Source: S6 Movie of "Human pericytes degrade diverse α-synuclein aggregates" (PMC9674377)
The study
The authors expose cultured primary human brain cells, mainly pericytes from control and Parkinson's disease donors, to different fibrillar forms (strains) of α-synuclein, and follow the protein with live imaging, immunolabelling and western blots.

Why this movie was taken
Most of the work uses pericytes alone; this movie is of a mixed primary culture grown from surgically removed human cortex, containing neurons, astrocytes, microglia and pericytes. The cells are unmodified and cell types are not labelled in the frames. Single panel: greyscale appears to be phase contrast; red is fluorophore-tagged fibrillar α-synuclein. The printed clock runs from 00:00 to 95:52, read as hours:minutes, about 16 min per frame. A small scale bar has no stated length. Unsure: the caption gives 90 h and fibrils110-atto647 after a 4 h pre-treatment, whereas the text citing this movie describes Fibrils added for 60 h (and elsewhere a 96 h timeframe), and the related figure names a 594 label.

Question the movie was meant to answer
Where is the labelled α-synuclein over time in a mixed culture, and does this differ between cells?

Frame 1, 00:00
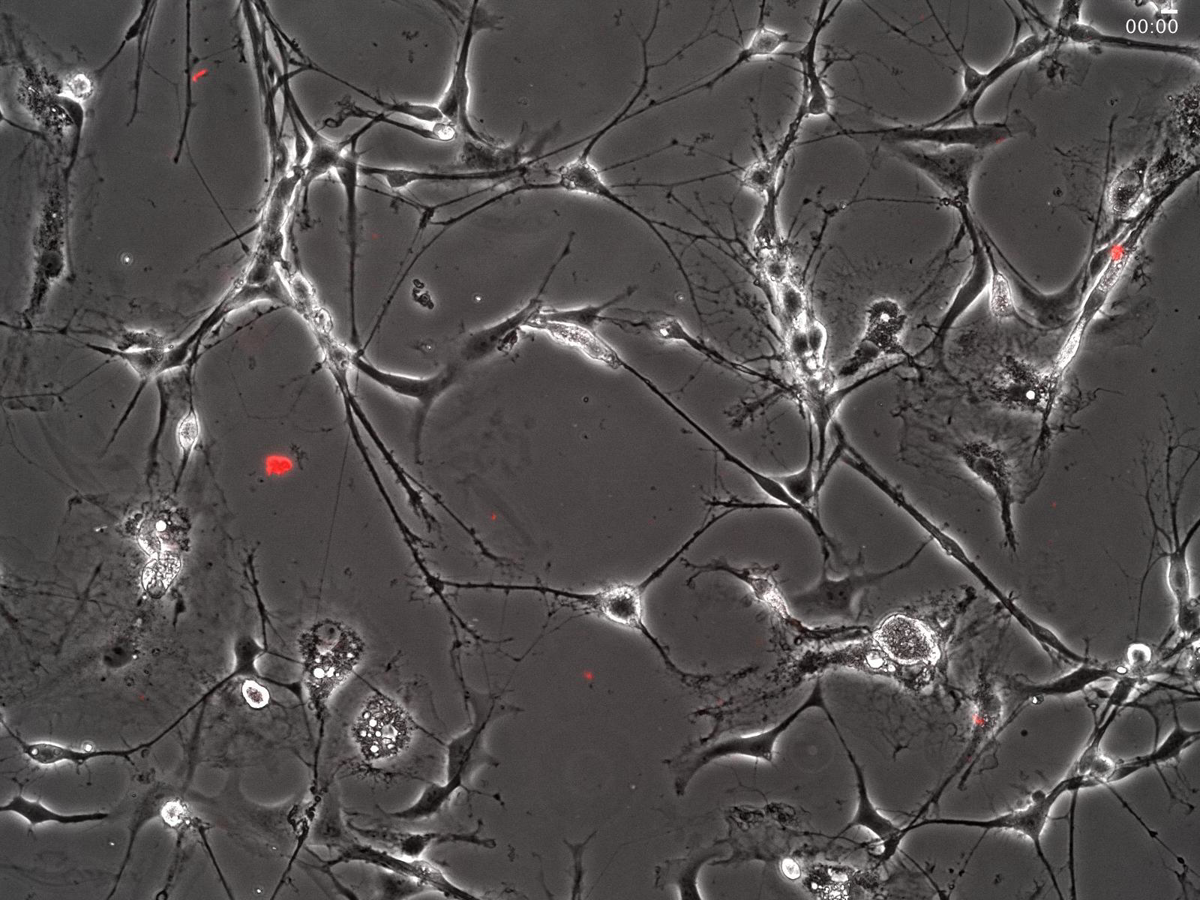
This mixed culture from adult human cortex brings together cells that normally share the handling of extracellular protein. Neurons release and take up α-synuclein, microglia engulf debris, astrocytes clear material around synapses, and pericytes, which wrap capillaries in the brain, can also internalise and degrade it. Fibrils usually enter by endocytosis or phagocytosis and pass to lysosomes, where they may be broken down or persist and perhaps template misfolding. Here the fibrils carry a fluorophore, so the movie asks which cells gather them and whether the label is then kept, moved or lost; it reports the tag, not intact fibrils or the cells' own α-synuclein.

At the start, most visible fibril label has not been taken up. The largest aggregate lies on open substrate between cells, and smaller ones are scattered, a few of them on or against cells, where phase contrast cannot separate binding from uptake. The cells already form a network of branched, thin-processed cells, probably neurons and glia, over very flat, spread cells that could be astrocytes or pericytes. Rounded, granular cells packed with refractile vacuoles look like phagocytes, probably microglia; the very faint signal in some could be early uptake or lipofuscin autofluorescence.

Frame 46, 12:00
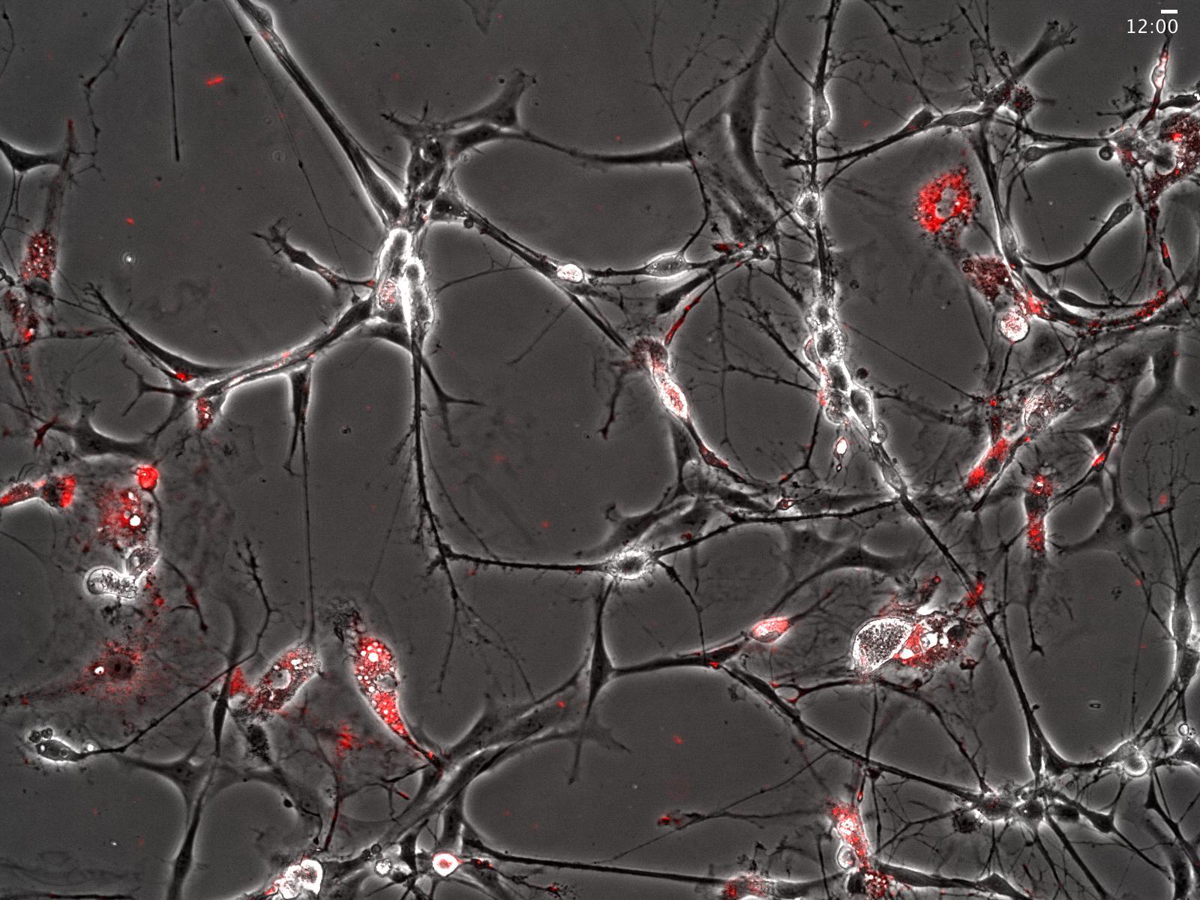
Over these 12 hours, a subset of cells accumulates fibril label, far more than the few visible aggregates could supply, so finer fibrils in the medium or on cell surfaces probably contributed. The vacuolated cells are faintly labelled by about 2 hours and strengthen steadily; one then elongates while heavily loaded, so it remains mobile. This rise makes lipofuscin unlikely as their main signal. In a flat cell, puncta gather around a dark, probably nuclear, centre, suggesting endosomes and lysosomes, though the compartment is unmarked. Slender, moving cells load too, perhaps microglia.

The large aggregate stays put until around 4 hours, when cells reach it. It then shifts progressively toward the vacuolated cluster, consistent with a cell pulling or carrying it; engulfment is not certain.

Meanwhile, the chain of compact, phase-bright cells and its long processes stay mostly unlabelled. If these are neurons, uptake is selective, with phagocytic and flat cells clearing more. Some small particles on open substrate remain uncollected.

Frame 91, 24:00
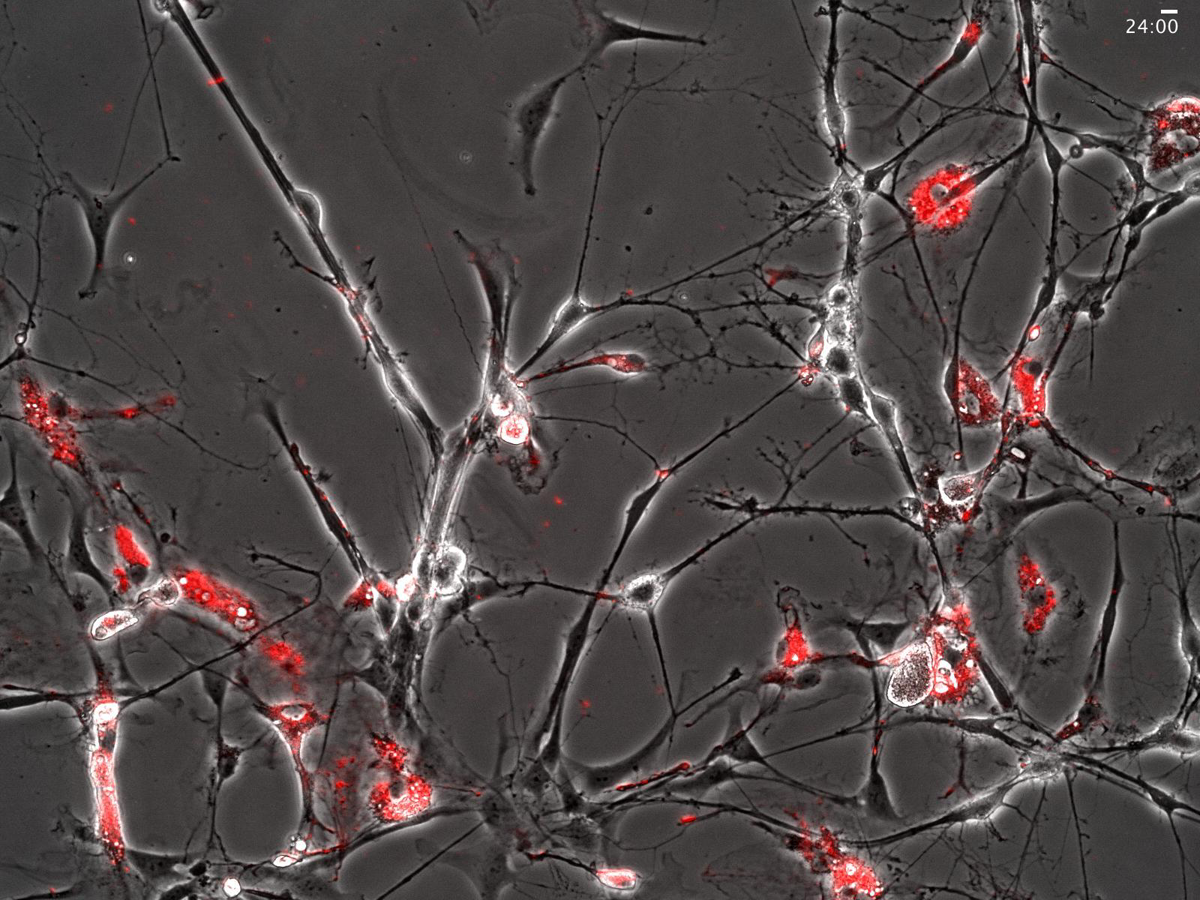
The culture is storing and carrying what it took up while still adding to it: the fibril label in view almost doubles between 13 and 24 hours. Loaded cells keep, and often intensify, their label with no obvious clearance, so uptake probably still outpaces loss; a retained tag cannot show that the fibrils are intact.

Load does not immobilise cells. The vacuolated cell that had elongated rounds up by about 16 hours, moves on and re-spreads, still packed with puncta. A neighbouring vacuolated cell starts much dimmer but roughly doubles its label by 24:00, so similar-looking phagocytes load at different rates and the dim one is not excluded from uptake. The flat cell barely moves, its puncta still crowded around the presumed nucleus.

The cell network remodels strongly: the phase-bright junction shifts and its processes straighten into taut bundles, suggesting traction and migration. One bundle sweeps onto a particle that had lain uncollected on open substrate, though the particle does not move.

The compact chain stays largely unlabelled although a small, rounded, loaded cell settles against its flank by about 16 hours. Another compact, refractile cell travels along the network with label inside its outline, so that shape alone does not predict low uptake.

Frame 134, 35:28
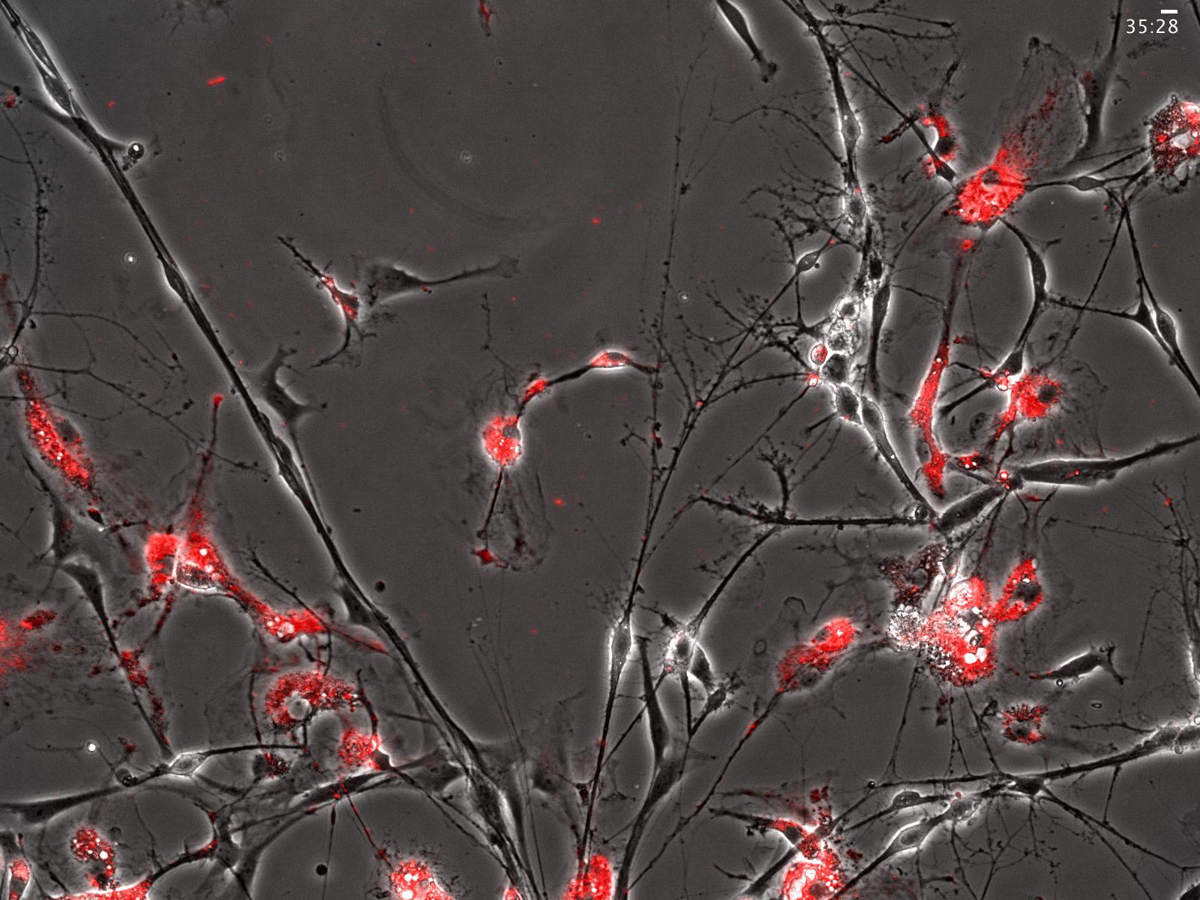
Fibril-loaded cells still gain label, about 40% more in view than at 24 hours, and redistribute their cargo while the network rebuilds around them; no clear loss or cell-to-cell transfer is visible. The refractile junction slides along its taut bundles and leaves the view by about 33 hours, probably drawn by tension. One heavily labelled cell parts from it and spreads on open substrate.

The flat cell that had barely moved stays compact until about 30 hours, then polarises and extends a broad lamella. Label streams into this sheet, and into long processes elsewhere, as if endosomes and lysosomes travel with the cytoplasm or along microtubules.

The vacuolated neighbour I called dimmer keeps filling through 29:36. In a separate pair below the compact chain, a vacuole-packed, faintly labelled cell wanders off and returns by about 34 hours against its loaded neighbour without catching up, so a cell's own uptake or degradation probably matters more than proximity. A migrating, branched cell also stays almost unlabelled, so motility alone does not drive loading. The bundle swings off the substrate particle and leaves it behind: contact alone was not enough for collection. The compact chain stays mostly unlabelled despite the loaded cell still on its flank.

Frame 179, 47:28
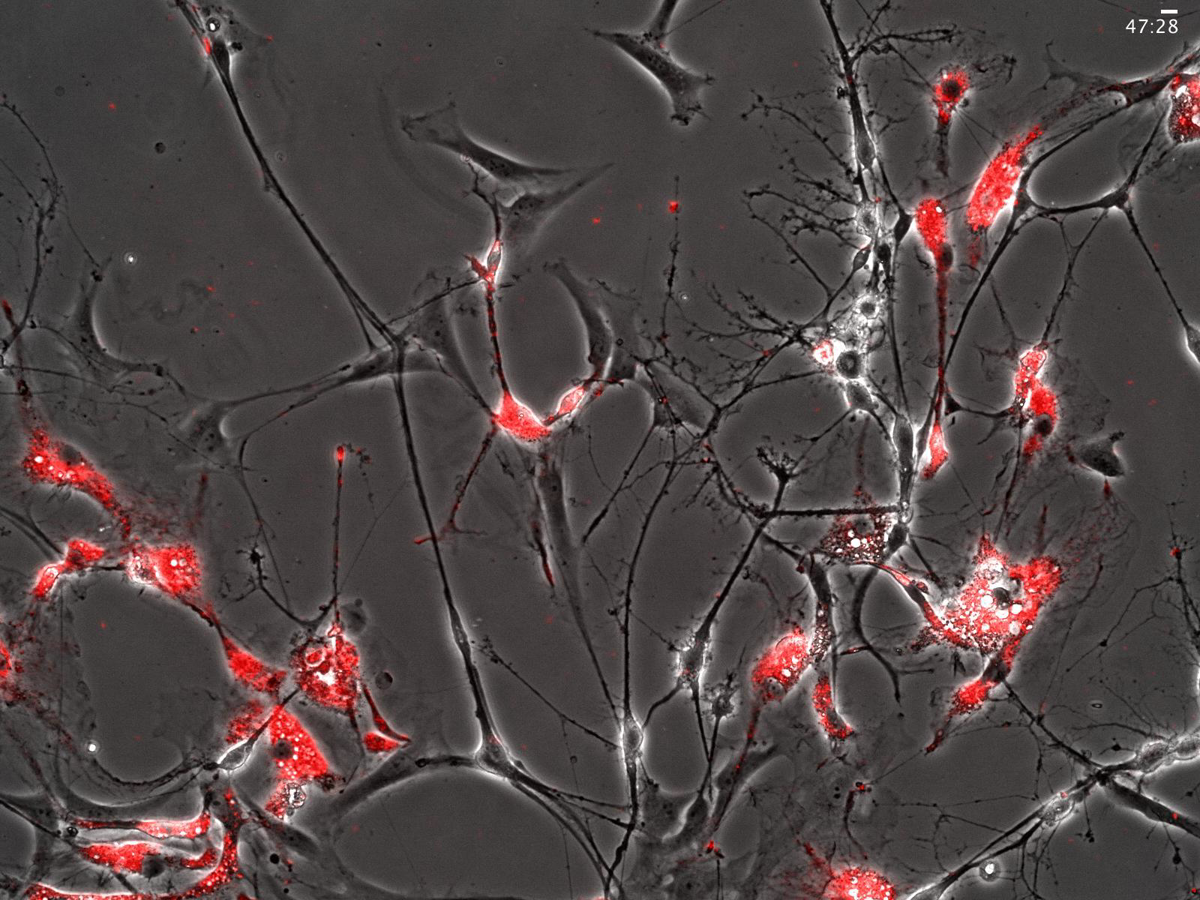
Cells are still adding to their fibril store, with the label in view up by about a fifth over 12 hours, while migration reshapes their contacts. At lower left, loaded cells round up, elongate and trade neighbours without obvious dimming, their puncta still around dark, presumed nuclei, so lysosomes are probably retaining the tag. The polarised flat cell collapses its lamella by about 37 to 38 hours, moves off and back, and ends spindle-shaped, with label gathered into its body: cargo follows cell shape.

Collection can now be watched. The substrate particle that the bundle left behind stays fixed until 41:36, is dragged and turned by a cell reaching out from the bundle at 41:52, and lies within that cell's outline by about 42:30, so pickup is direct, though engulfment is unproven.

Discrete label also changes hands. A labelled spot rides an almost unlabelled flat cell, then hangs on a fine beaded process, probably a neurite, when that cell tears away and rounds up around 41:36. It stays on the process, which suggests that it was stuck to the surface.

Several other flat cells crawl into the central gap and touch loaded cells, yet stay almost unlabelled. This qualifies my earlier grouping: flat shape does not predict uptake. A dimmer vacuolated cell in the cluster below the compact chain separates, still dimmer, and the chain stays mostly unlabelled.

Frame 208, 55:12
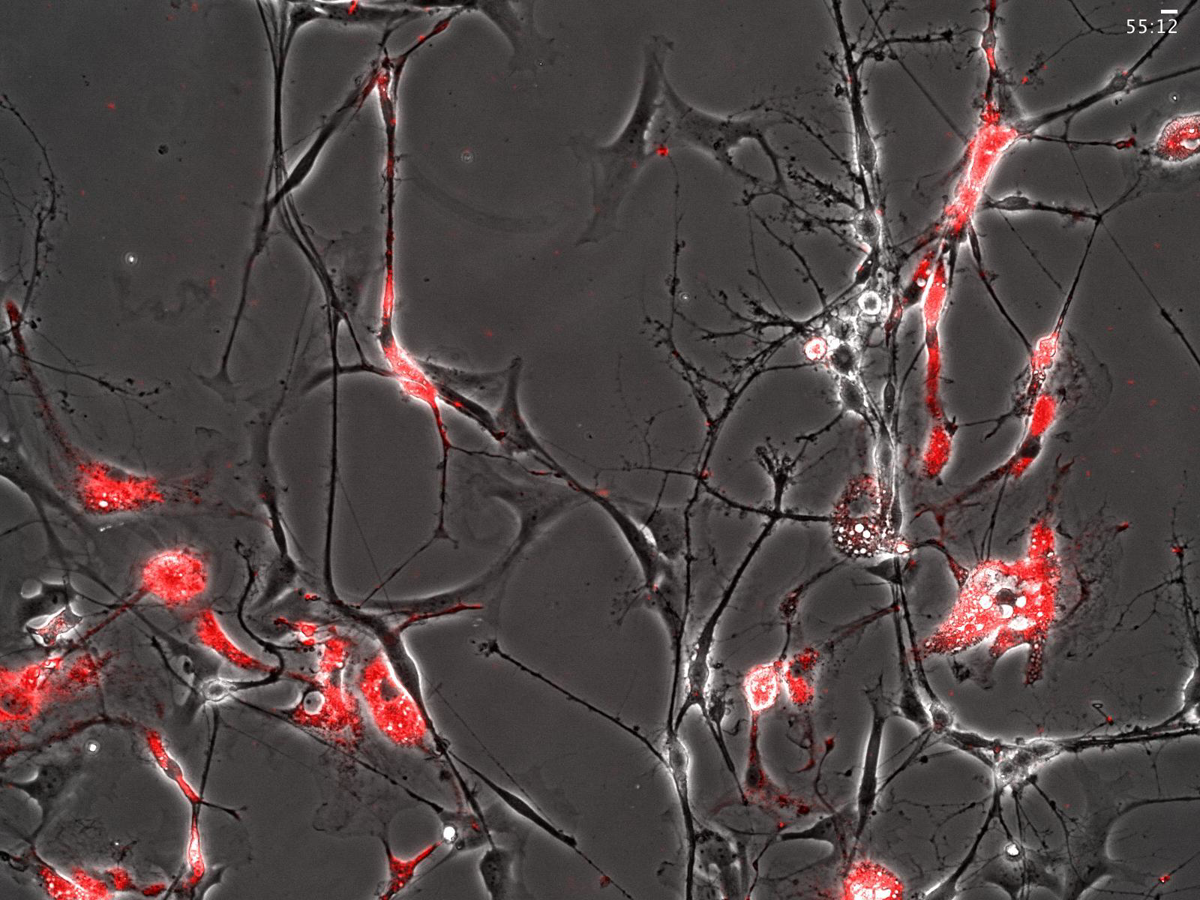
Loaded cells keep their fibril label while they move, and the total in view has stopped climbing, so intake and any losses now roughly balance. The central loaded cell slides along its bundle after about 50 hours and stretches, as a second labelled cell draws away ahead of it. Label lines the long strand between them, probably endosomes and lysosomes within extended processes. Pericytes are known to pass α-synuclein through nanotube-like bridges (PMC5322400), but no recipient visibly gains label here.

At upper right, separate loaded cells converge by about 51 hours and realign along shared processes. In the lower-left cluster, loaded cells round up and change partners without obvious dimming.

Two weakly loaded flat cells pick up discrete label as they converge. One runs over a spot that had lain fixed on open substrate until 53:04. The other spreads over the spot on the fine beaded process and lifts it off by 53:36. That second spot has now passed from a flat cell to the process and on to another flat cell, always as one piece, so particles can move between cells without bulk uptake.

Another almost unlabelled flat cell rounds at 54:24, appears as two joined bodies at 54:40 and as two elongated cells by 54:56, probably a division. The dimmer vacuolated cell remains dimmer, and the compact chain mostly unlabelled.

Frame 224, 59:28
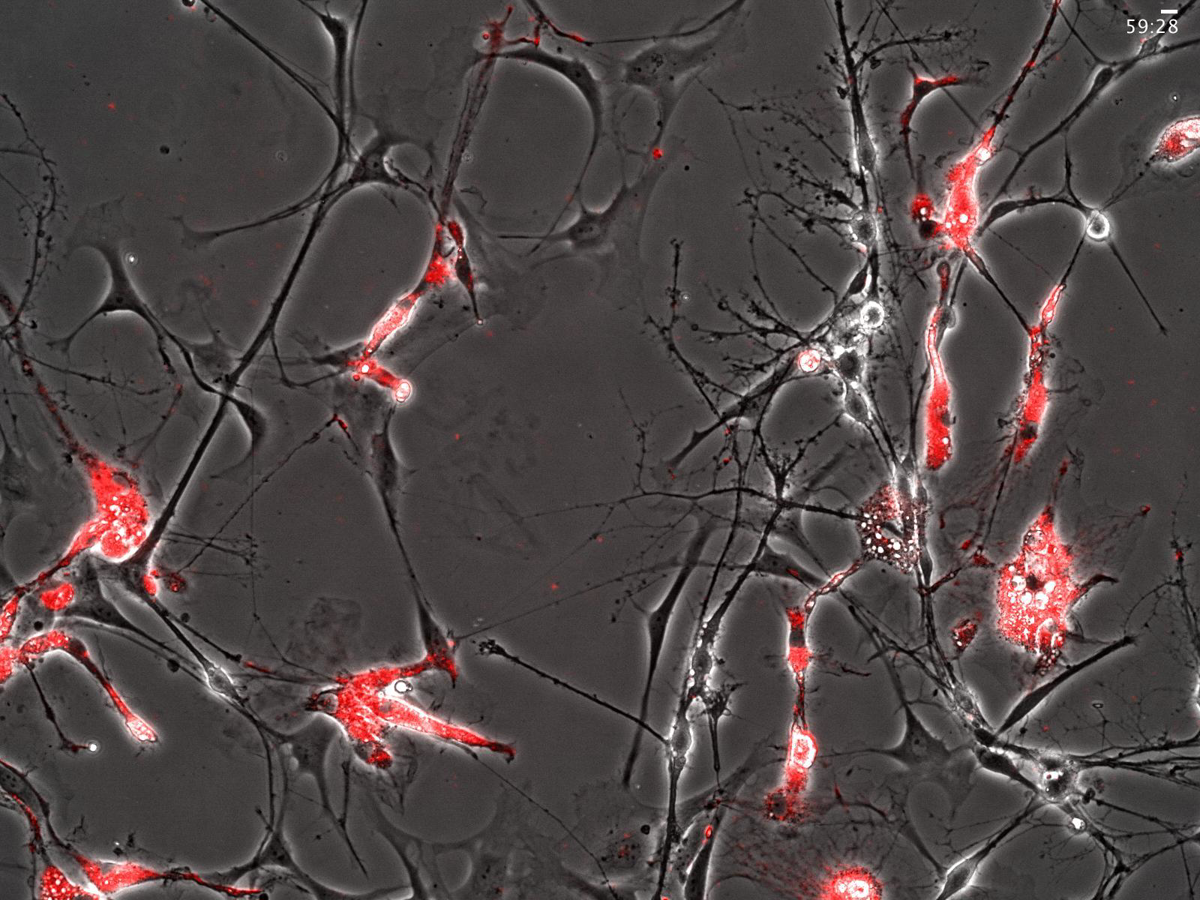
The loaded cells are now contracting and regrouping, and their fibril label mostly goes wherever the cell body goes. The central cell that was stretched along its bundle shortens, and label in the long strand thins as the bodies brighten, so the cargo was probably drawn back rather than passed on. Below it, a loaded process already lies toward the flat-cell network early in this interval and is mostly withdrawn by 59:28.

An exception shows how label can leave a cell. In the lower-left cluster, the labelled tip of a loaded cell's process, joined to it only by thin strands at 55:12, draws out as the cell pulls back and is a separate body by about 56:16. It then travels alongside the almost unlabelled bundle, so the cell has probably shed it.

Near there, two loaded cells meet and overlap by 57:20; fusion cannot be told from stacking. A slender loaded neighbour compacts into a small round body, either migrating or failing.

The large vacuolated cell re-spreads symmetrically and pulls in its tail, leaving a small labelled piece behind.

The spot lifted from the fine process travels away and back with its flat cell; surface attachment remains possible. The dimmer vacuolated cell and the compact chain are unchanged.

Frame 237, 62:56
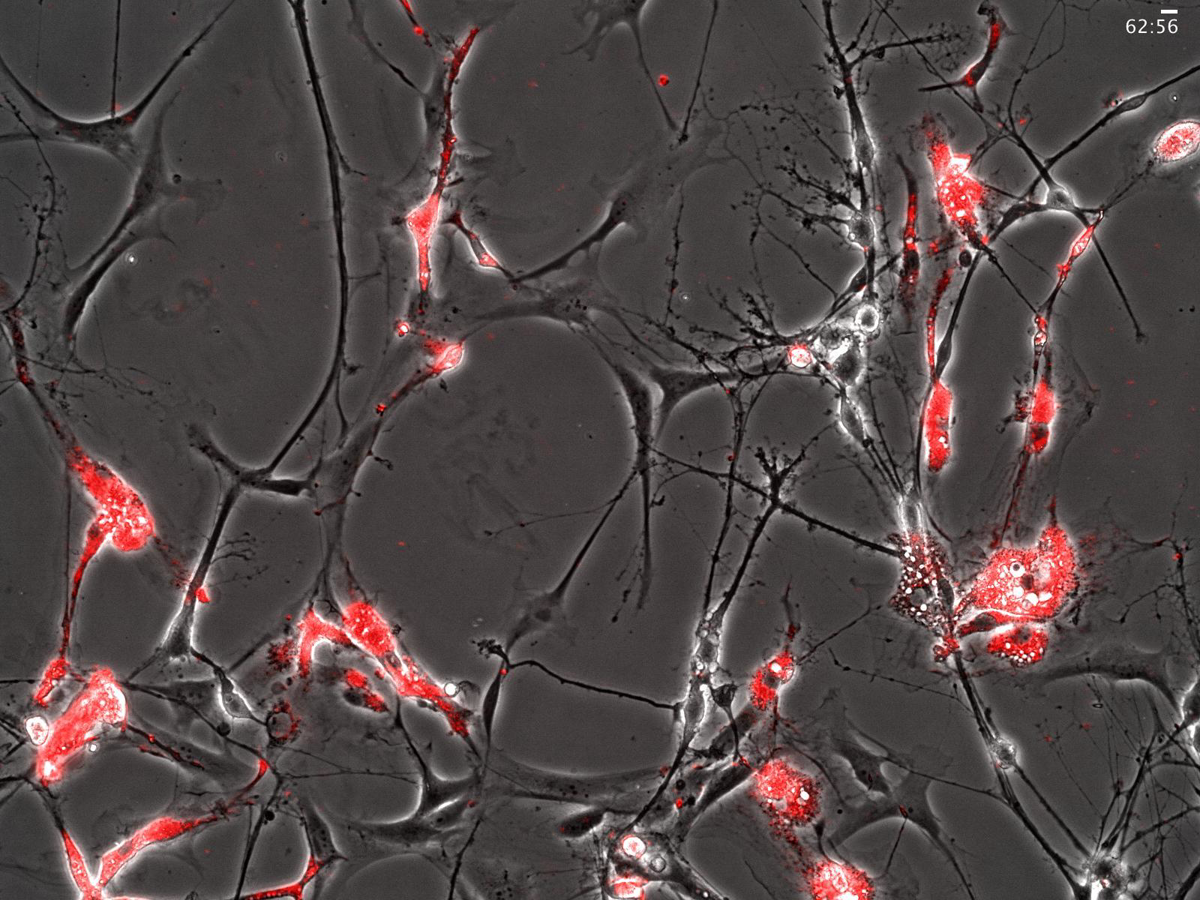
Loaded cells keep their fibril label while separating, spreading and making new contacts. The central bundle-riding cell and its partner below part as their linking strand thins by about 61:52. Both bodies stay bright, which fits cargo being held with each cell body rather than emptied across the link. The lower one then spreads into a rounded, vacuole-rich form, so a vacuolated look may partly be a cell state.

The large vacuolated cell pushes an extension over the small piece it left behind, probably regathering it, and by 61:52 reaches its dimmer neighbour. About an hour of contact brings no visible brightening there.

At left, the piece that had come off a loaded process is left on the substrate as the unlabelled bundle moves away by about 60:16, until the bundle swings back against it near the end; uptake is not shown. One arm of that network gives way after 62:24 and recoils to a stub, suggesting tension. Unlabelled flat cells meanwhile bridge the gap to the compact chain. The small loaded cell on the chain's flank shifts outward at about 61 hours and returns, but the chain itself stays mostly unlabelled.

